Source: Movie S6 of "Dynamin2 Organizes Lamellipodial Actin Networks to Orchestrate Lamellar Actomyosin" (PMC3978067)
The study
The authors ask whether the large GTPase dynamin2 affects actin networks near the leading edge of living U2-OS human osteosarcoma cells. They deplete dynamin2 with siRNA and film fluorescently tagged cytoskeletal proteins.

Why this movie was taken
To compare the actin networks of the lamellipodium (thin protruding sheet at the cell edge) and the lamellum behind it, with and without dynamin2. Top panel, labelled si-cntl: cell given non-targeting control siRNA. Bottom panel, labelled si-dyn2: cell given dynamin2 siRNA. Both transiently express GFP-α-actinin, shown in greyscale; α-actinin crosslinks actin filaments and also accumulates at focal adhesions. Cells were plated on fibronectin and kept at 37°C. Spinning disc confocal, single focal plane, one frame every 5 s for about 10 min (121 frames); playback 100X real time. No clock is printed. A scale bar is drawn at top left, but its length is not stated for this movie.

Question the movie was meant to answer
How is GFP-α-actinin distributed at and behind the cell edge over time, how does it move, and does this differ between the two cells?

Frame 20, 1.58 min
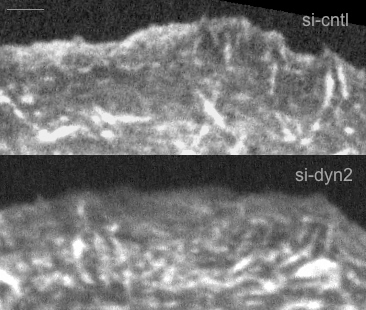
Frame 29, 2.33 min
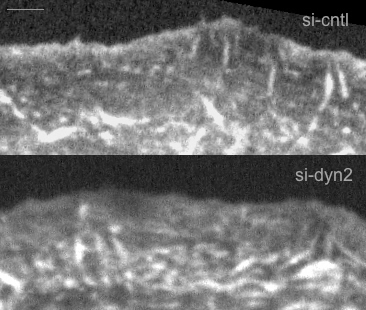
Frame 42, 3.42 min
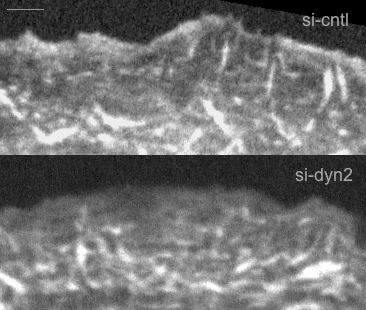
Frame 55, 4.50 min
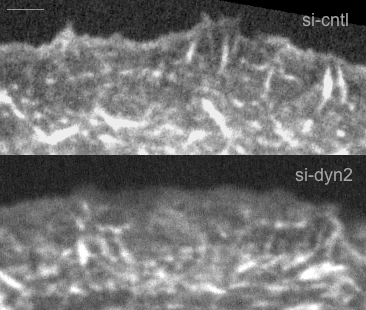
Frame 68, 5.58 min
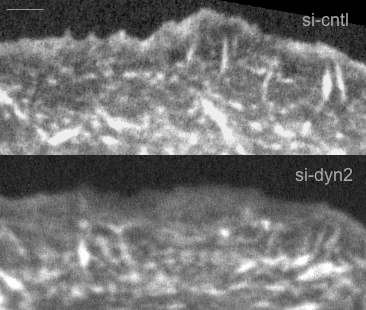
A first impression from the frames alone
The flank lamellum moves obliquely, converging on the lobe as well as creeping inward. My notes described the row as creeping inward only. In the close-ups, two row segments, a row spot, the vertex of the V-shaped plaque and a small plaque beside it also shift toward the lobe. By eye, the sideways shift is similar to or somewhat smaller than the inward one, a few tenths of a bar length over about 8 min. The lobe's main radial bundle and the plaque beneath it hardly shift sideways, so uniform stage drift does not explain this. Row and plaques probably ride on one slowly contracting sheet pulled toward the lobe, so the row is not fixed even though it is decoupled from the fast edge.

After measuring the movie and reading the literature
Actin behind the cell edge converges as it retreats
In this control cell the actin band behind the edge drifts sideways as well as inward, because the network on both sides of the bulge flows towards a common region deeper in the cell, while the plaque under the bulge stays in place.

The cause could not be tested: the cell body lies outside the crop, no myosin inhibitor or beads were used, and a test of whether flow aims at the bulge or the cell body was inconclusive.

What is seen is solid. The reader noted that the alpha-actinin band behind the left flank of the control cell drifts towards the lobe while creeping inward. Left row segments moved about 11 px sideways and 13 to 17 px inward in 8.25 min, while the main lobe bundle moved about 3 px sideways, the other way. A flow map and an independent spot linker agree: 15 of 15 row tracks left of the lobe move right and 0 of 11 on the right do. The gradient is negative in all 16 intervals, which uniform drift cannot produce, although drift does blur absolute shifts and early in the movie the part nearest the lobe hardly moved sideways.

The right side converges too, so this is a property of the whole sheet. Flow is well off the edge normal in this cell, 37 against 3 degrees on the left. A single focus well below the lobe fits roughly, but the left flank alone moves as a near-parallel sheet.

The reader's idea of row and plaques riding one sheet is only partly right. The plaque under the lobe stayed within 1 px and the V plaque mostly reshaped, although a far-left plaque and a right adhesion crept inward. In both S7 cells alpha-actinin converged while paxillin showed little or no convergence.

Across other movies the gradient repeats in 8 of 9 measurable cells, two-sided in 6. The S8 dynamin2-depleted cell goes against it and the T141A cell flows one way. The convergence axis matches the edge apex in 5 of 10 converging cells and is displaced in 5, so pulling by the lobe is less likely than ordinary radial flow but is not excluded.

The paper already describes uniformly radial retrograde flow in control cells and shows projections in Fig 1F, with speeds from edge-orthogonal lines. Alexandrova and colleagues reported lamellar flow at one velocity along and between radial fibres whose outer ends stay fixed, and Tojkander and colleagues describe U2OS arcs moving to the cell centre. The observation is real and ordinary. The remaining remark, that orthogonal kymographs may understate flank speed, rests on this cell and held on only 12 of 22 cell sides.

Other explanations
1. The lobe itself pulls the flank sheet: about 0.15. For: axis x=186 [153,215] includes the apex at 209, and the row focus x 178-231 does too. Against: lobe material itself flows inward; the focus lies about 180 px or more below the apex; the axis is off the apex in 5 of 10 converging cells. Not excluded.
2. Flow simply normal to the local edge: about 0.05 for this cell (left: normal 3, flow 37 degrees; right: -15 vs -34). In general it is not rejected: flow exceeds the edge normal by 10 degrees or more on 12 of 22 cell sides only, without intervals.
3. Drift, rotation or zoom: about 0.04. Drift is present but gives no gradient; the fixed lobe plaque and material moving inward on both its sides argue against zoom. No fiducials.
4. Turnover mimicking motion: about 0.03 for the row, since continuous tracks over at least 3 min agree with patches; real for the V plaque.
5. Row and plaques riding together on one sheet (the reader's wording): about 0.03. The lobe plaque is fixed and S7 paxillin hardly converges; yet the far-left plaque and right adhesion do creep inward.

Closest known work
PMC2535565 (Alexandrova 2008, passages read): nearest. Lamellar flow runs along radial fibres and between them at the same velocity while the outer ends of the fibres stay put; lamellar flow slows with a Rho-kinase inhibitor. Same: one lamellar sheet moving past anchored ends. Differs: other cell types (B16, 3T3, REF-52 among those filmed), kymographs rather than a sideways map.
PMC4714978 (Tojkander 2015, passages read): U2OS arcs flow towards the cell centre and the foci along an arc draw closer. Same cell line and direction; differs in having no flank versus lobe vectors.
PMC3978067 (source, passages and figures read): radial flow stated, not measured as vectors.
PMC5705165 (abstract only): model with centripetal flow from contraction.
Left as new: only the numbers for the sideways component in this cell.

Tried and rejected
Long-range tracking of the V vertex (forward and backward disagree). First edge trace, corrupted by the label right of x=300, redone with the label removed. Locating the pull by comparing convergence axis with edge apex: inconclusive. The earlier argument that the si-dyn2 edge lacks a lobe was dropped: its axis, 254 [204,304], also includes its own apex at 218. MLC2 in the S1 si-dyn2 cell and S8 S61D: too few intervals. Tracker under-recovers in S8 control (-0.009 for -0.015). Focus fit on the left flank alone diverges. No micrometre speeds, as the bar length is unstated.

